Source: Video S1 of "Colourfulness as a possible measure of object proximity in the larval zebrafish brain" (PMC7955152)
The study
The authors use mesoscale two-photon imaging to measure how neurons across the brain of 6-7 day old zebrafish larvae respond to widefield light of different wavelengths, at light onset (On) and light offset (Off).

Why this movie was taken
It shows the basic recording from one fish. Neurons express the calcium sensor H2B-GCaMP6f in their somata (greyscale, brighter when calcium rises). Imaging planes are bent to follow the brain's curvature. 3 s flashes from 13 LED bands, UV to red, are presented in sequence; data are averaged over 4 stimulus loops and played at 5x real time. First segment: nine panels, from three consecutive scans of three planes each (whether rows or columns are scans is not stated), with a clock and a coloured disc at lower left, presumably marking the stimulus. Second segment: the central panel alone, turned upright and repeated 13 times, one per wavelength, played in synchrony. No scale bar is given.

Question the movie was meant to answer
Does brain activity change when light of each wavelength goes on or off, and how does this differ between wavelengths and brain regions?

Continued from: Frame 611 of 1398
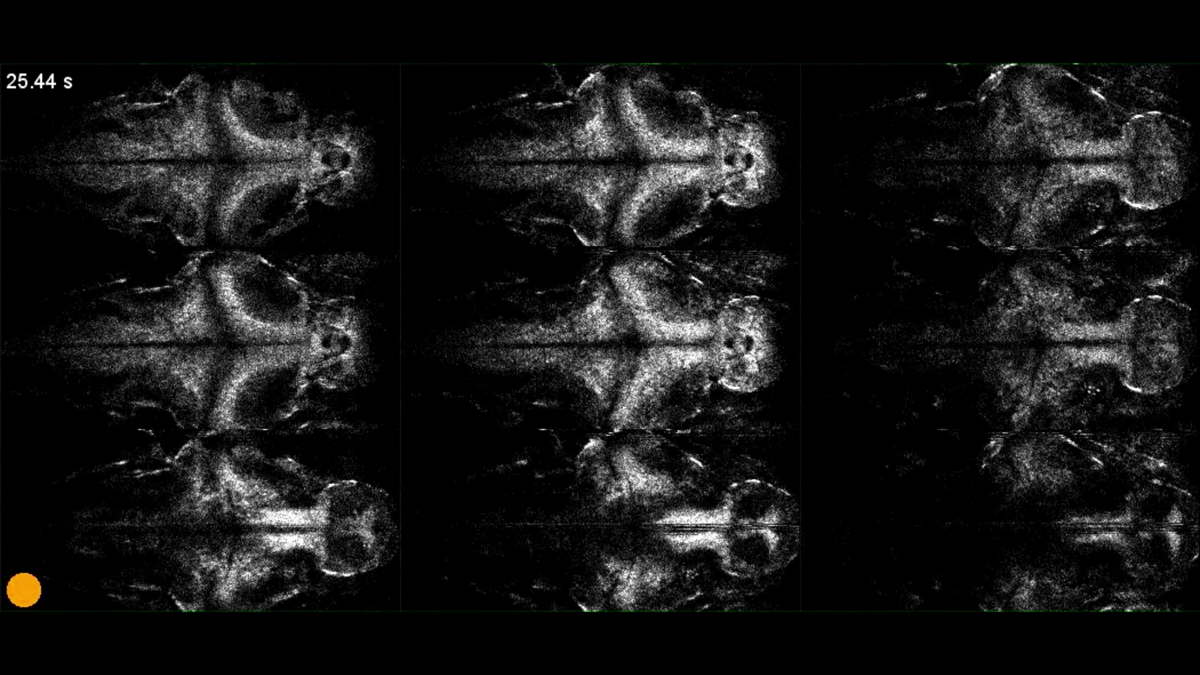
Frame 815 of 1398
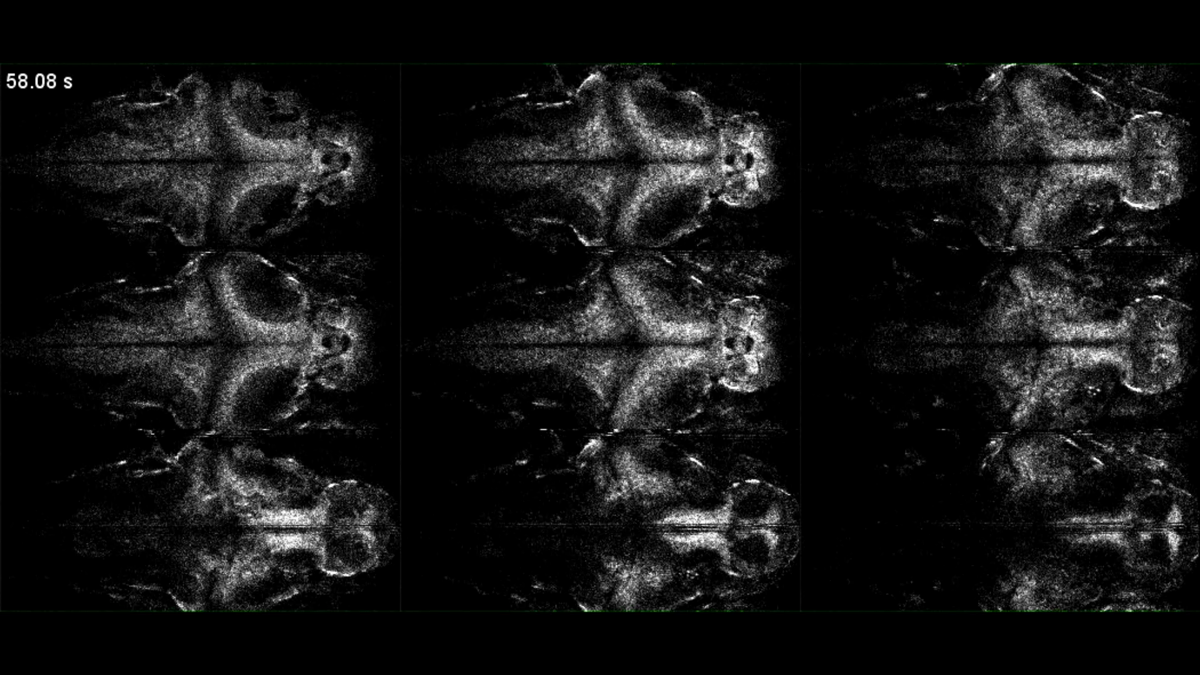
Midbrain neurons answer every flash from amber through green to blue mainly when it ends. After amber (by 27.36 s) the tectal bands surge in all planes, by about half in the least affected set and almost to double in the deepest. Four green-to-cyan flashes follow, and in each the bands decline or hold in the light, then rebound within about 1 to 2 s of offset. Blue, on from 54.24 s, arrives while the previous Off response is fading. It evokes no broad On rise, and the bands dim to about 56.2 to 56.6 s. In one set of planes they begin to recover just before the disc goes, and by 58.08 s all have brightened on both sides, most in the deeper-looking ones.

These rebounds imply new firing, through retinal Off cells or release from inhibition. In other work, larval bipolar cells combine red, green and blue cone signals in Off circuits, opposed to On signals from UV cones [PMC8669161], which would favour this pattern. Blue's rebound is weaker than most in the shallower planes, so its On and Off drives may partly cancel. The dimming in light may still be mostly decay.

Cells around the midline cores follow by only a few percent.

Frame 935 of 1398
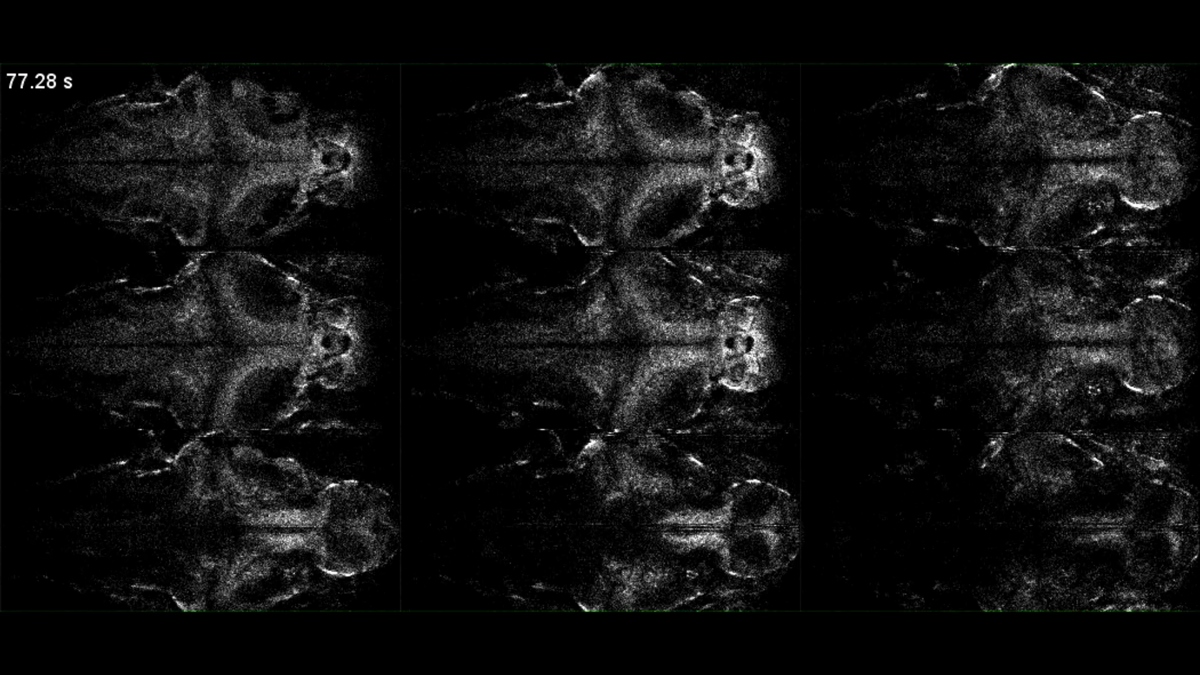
Midbrain neurons switch to On responses for the three shortest wavelengths. Violet (from 60.00 s), a second violet-looking band (66.24 s) and probable UV (72.00 s) each raise the tectal bands within about 0.5 s, and calcium then fades, past offset, without a clear rebound in most planes. For UV the bands are dim at 71.52 s, much brighter by 72.48 s on both sides, and peak near 73 s, having about doubled in the middle set of planes. They fade while the light is still on and keep falling to 76.8 s. In the deeper-looking planes the UV response is smaller than the first red one.

UV cones probably supply this drive through retinal On cells; other work links UV cones to prey capture [PMC7383236]. Adaptation or inhibition then likely cuts firing. The contrast with blue's mainly Off response suggests opposing cone signals more than a simple loss of sensitivity at short wavelengths.

The tectal bands gain most in absolute brightness, but the tissue behind them also rises, by about 25 to 85% of its lower starting level, so the drive is not confined to the tectum. Cells around the midline cores rise and fall weakly with it.

Onset near 72 s fits a thirteenth flash at 6 s spacing.

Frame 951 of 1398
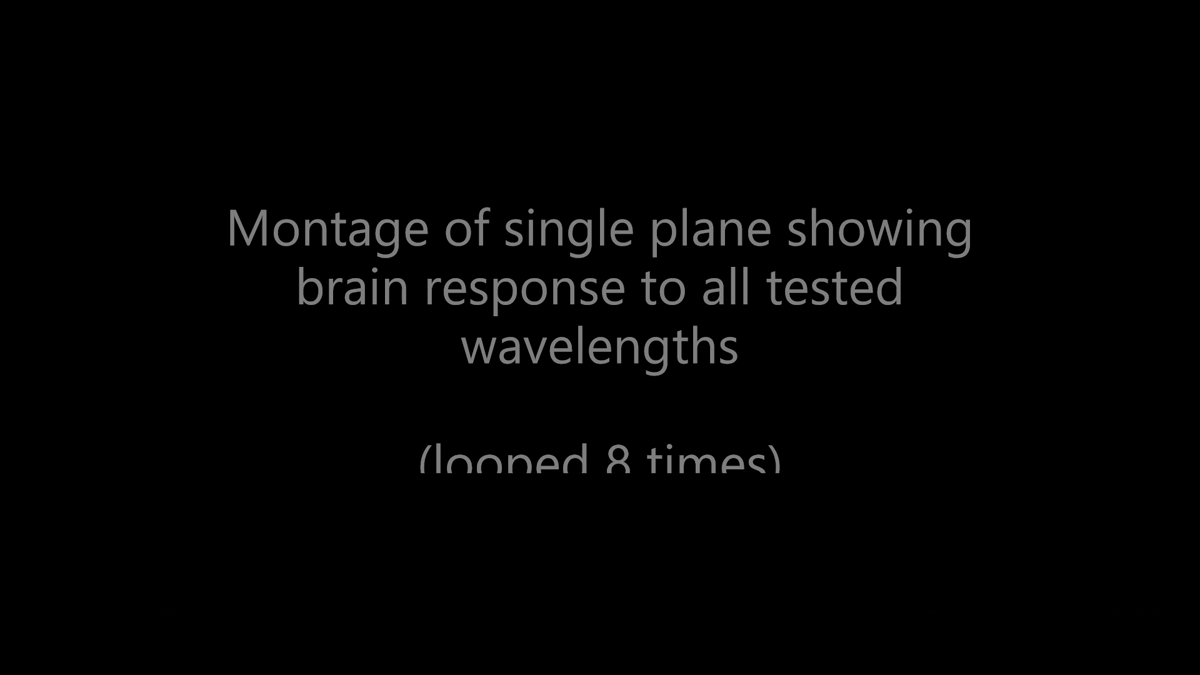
No brain activity is shown here: the recording of all planes has ended and a title introduces one plane viewed at every wavelength. The last clock reading, 77.28 s, fits thirteen flashes 6 s apart.

If the stimulus loops ran without a pause, the first red flash usually followed the UV flash. Midbrain neurons showed no visible Off rebound after UV, which favours a true On response to red. Yet the tectal bands ended the sequence clearly dimmer than they were at clock zero, by a third or more. The loops therefore probably do not join seamlessly. A pause, some unmarked light, or the start of laser scanning may have raised calcium before the first red flash, and could have added to the response credited to it and to the long fall that followed.

Aligning the same cells across wavelengths should test whether red and UV mainly drive On responses while blue favours Off. Each panel will still carry calcium left by the preceding flash. The eight announced loops are presumably replays, so they would add no independent trials.

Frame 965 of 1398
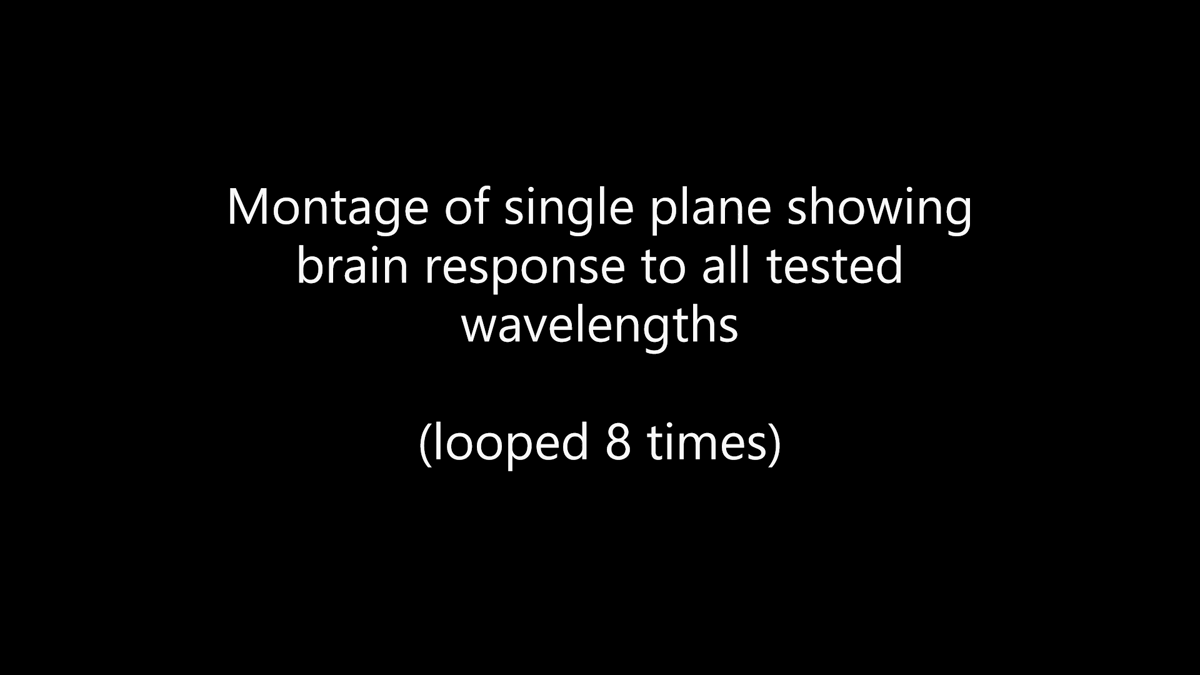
No neurons are shown over this interval: the title only becomes fully legible, so the brain's responses are neither extended nor tested here, and the readings of On drive at red and UV and Off drive at blue stand as they were.

The coming comparison follows one plane, so the same tectal and neighbouring neurons can be judged at every wavelength without differences in depth or between scans. That should show whether the switch from On to Off occurs within one region, as opposing cone inputs would probably produce, but it cannot settle whether deeper and shallower cells differ.

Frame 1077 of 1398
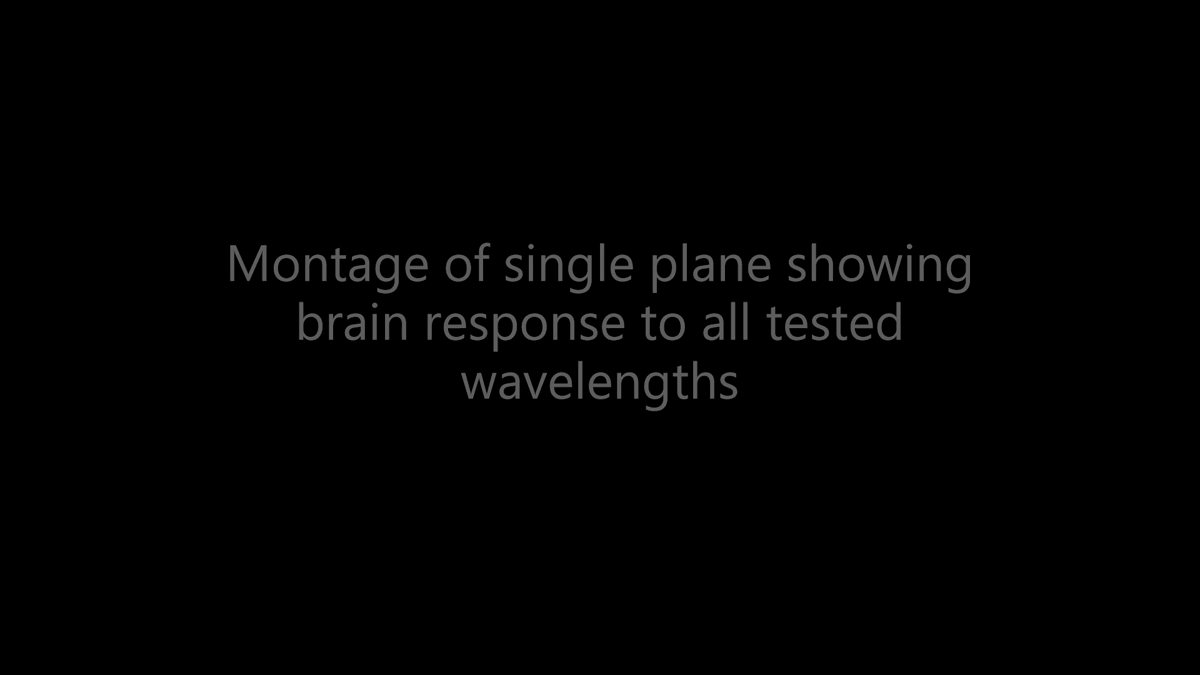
The brain is still not shown: the title only fades out, so nothing here tests whether midbrain neurons respond to onset at red and UV but to offset at blue.

The comparison to come can, however, separate true suppression by light from leftover calcium. If dimming during a flash is only decay, tectal neurons should start that panel bright from the preceding Off response and fall smoothly, with no change in slope when the light comes on. If light suppresses them, the fall should begin or steepen at onset, even from a low start, allowing for the lag of nuclear calcium. A rise from any starting level would instead point to new On drive. The same test applies to cells in front of the tectum, if this plane includes them.

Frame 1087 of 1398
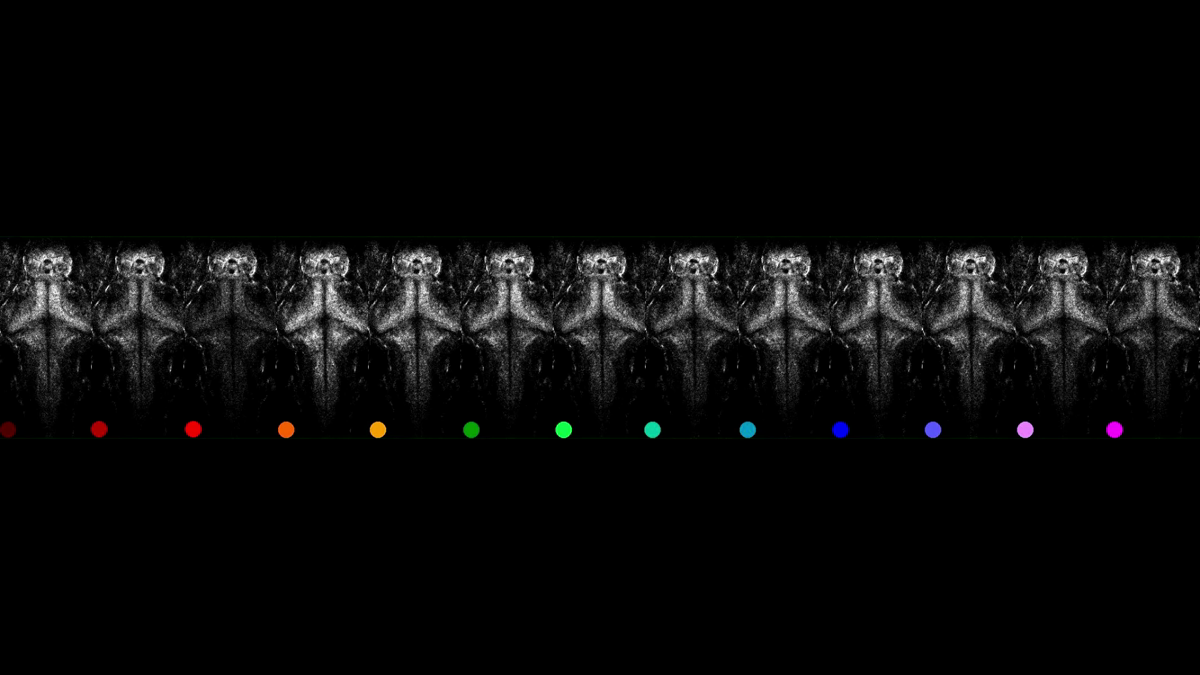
Midbrain neurons hold clearly different calcium levels during the 13 flashes. The same plane is now shown side by side with every stimulus disc on, but one moment cannot separate a response from leftover activity. The medial columns and tectal bands are brightest in the fourth panel (orange), fairly bright in the first red panel and dimmest in the third. Tissue behind the tectum and along the hindbrain differs in the same way for the third and fourth, by about threefold, so the shifting activity reaches well back. The ring of cells in front, probably forebrain and epithalamus, varies much less, which argues against a difference in detection.

If the flashes have just begun, the pattern fits carry-over: orange would inherit the Off response that followed the third flash, and the third red would inherit the low calcium left by the second. The first red panel also starts fairly bright, so its calcium needs tracking before I credit it all to red.

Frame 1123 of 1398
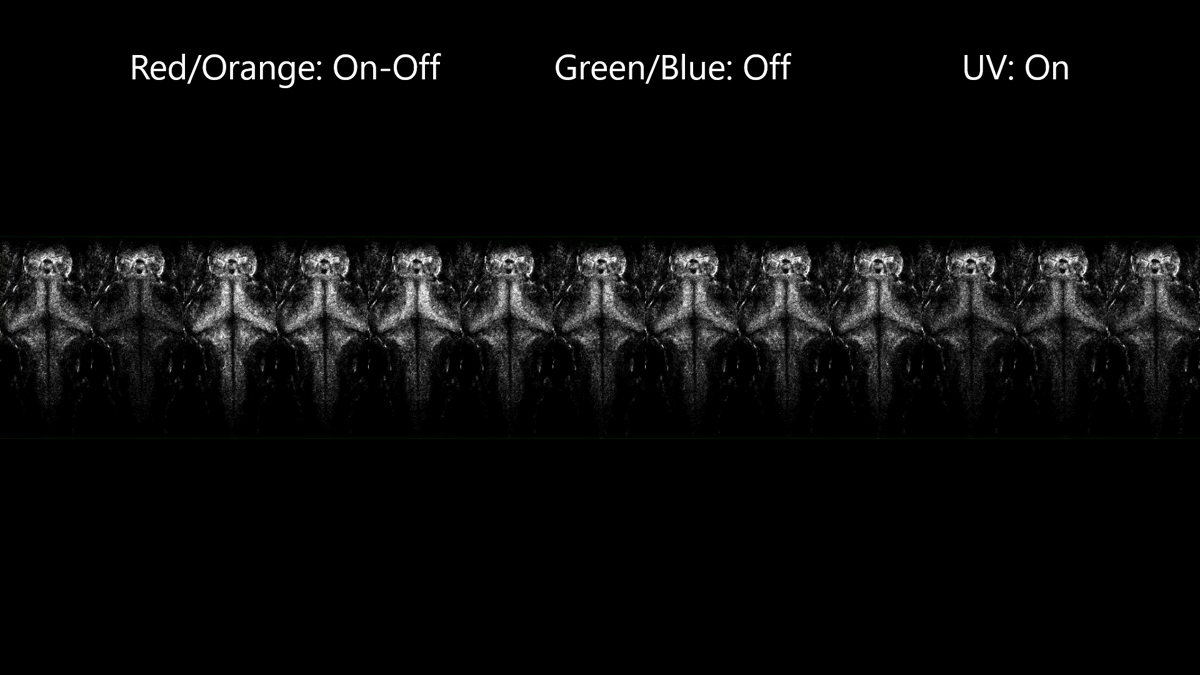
Tectal and neighbouring neurons in one plane change their timing with wavelength. In the three shortest bands (violet to UV) the tectal bands surge during the flash, with the largest absolute gain in the tectum, then fade through offset without a rebound. In most green-to-blue panels calcium stays low or falls in the light, then rises after it ends. The fifth panel (amber) shows both, brightening in the light, easing, then brightening again after offset. The stable forebrain ring argues against a detection artefact.

The authors' captions (On-Off, Off, On) summarise this, but the reds vary: the first shows mainly On with a brief plateau around offset, the second no rise at all, and the third a modest On rise followed by a larger, lasting one after offset. The third ends bright where orange began bright, confirming carry-over.

Depth cannot explain a switch within one plane, so differing cone inputs, probably opposed in the retina, are favoured. UV ends dim, so the first red panel's bright start is probably not leftover UV activity.

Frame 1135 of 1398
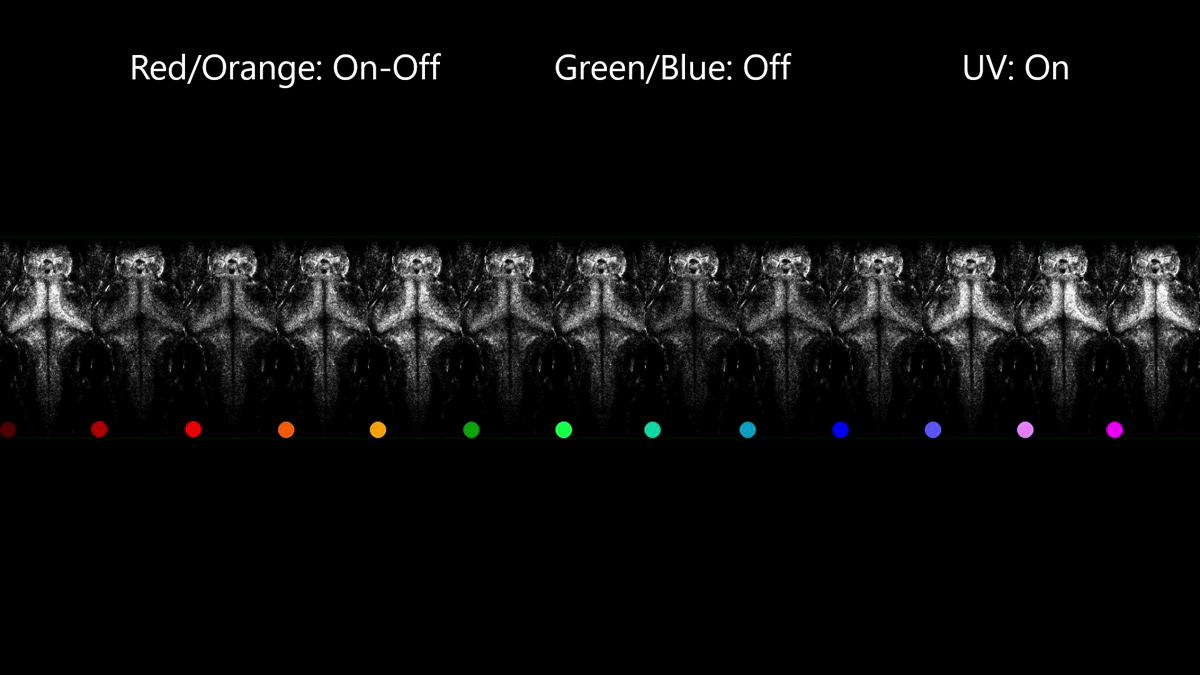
Tectal neurons begin the aligned cycle again, each panel starting with calcium left by the previous flash. At onset the orange panel is bright like the end of the third red, and the third red is dim like the end of the second. The first red has no such source, since UV ended dim.

From these unequal starts, light drives the three shortest-wavelength panels up strongly, the longest-wavelength of them peaking slightly earlier than the shortest. The tissue behind the tectum and the hindbrain gain less in absolute brightness but rise too, so some activity probably passes to premotor circuits. In the middle short-wavelength band one side of the tectum gains more, perhaps from uneven illumination or plane tilt. The first red and amber also rise, and the third red climbs from 48 to 80% of orange's dim midpoint level, a modest but clear On response.

Orange, teal and cyan fall. Teal was already falling in the dark and its fall only slows in the light, so decay is sufficient there. Orange holds level until its light comes on and falls only afterwards, which fits suppression by light, though delayed decay is possible. The stable forebrain ring argues against gain changes. This is a replay, not a new trial.

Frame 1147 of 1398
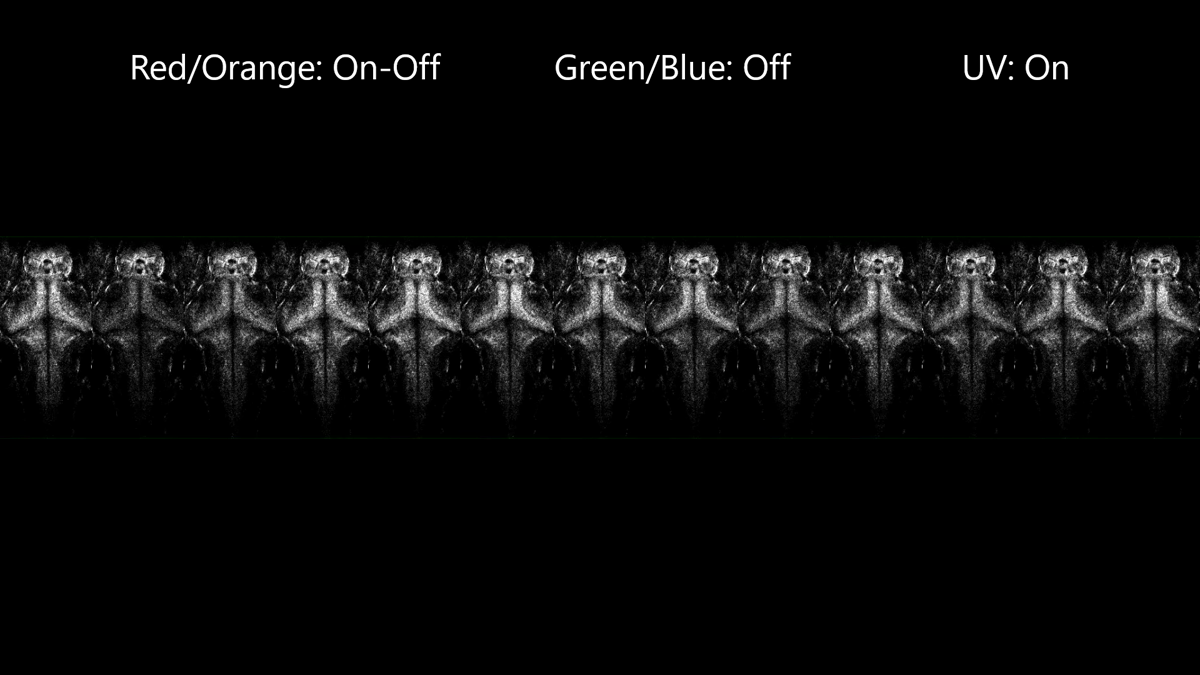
Tectal neurons sort themselves by wavelength as the aligned flashes end, firing anew at some offsets and merely recovering at others. The tectal bands and the tissue behind them brighten on both sides in the dark green and teal panels, within about a second of offset if playback speed is unchanged. Orange and amber fade in the light and then rebound, so carry-over cannot explain their later rise. Retinal Off cells or release from inhibition could supply this drive.

The three shortest-wavelength panels lose calcium during the flash and go on losing it, as adapting On drive would predict. The first red fades too but levels off around offset, so a weak Off drive may hold it up. The second red stays low, and the green-blue panel has only begun to recover, so the authors' groupings hide real variation.

Blue starts to brighten very slightly in the last moment of light, so a delayed On response or relief from early inhibition may add to its rise after offset. The steady forebrain ring again argues against a detection change.

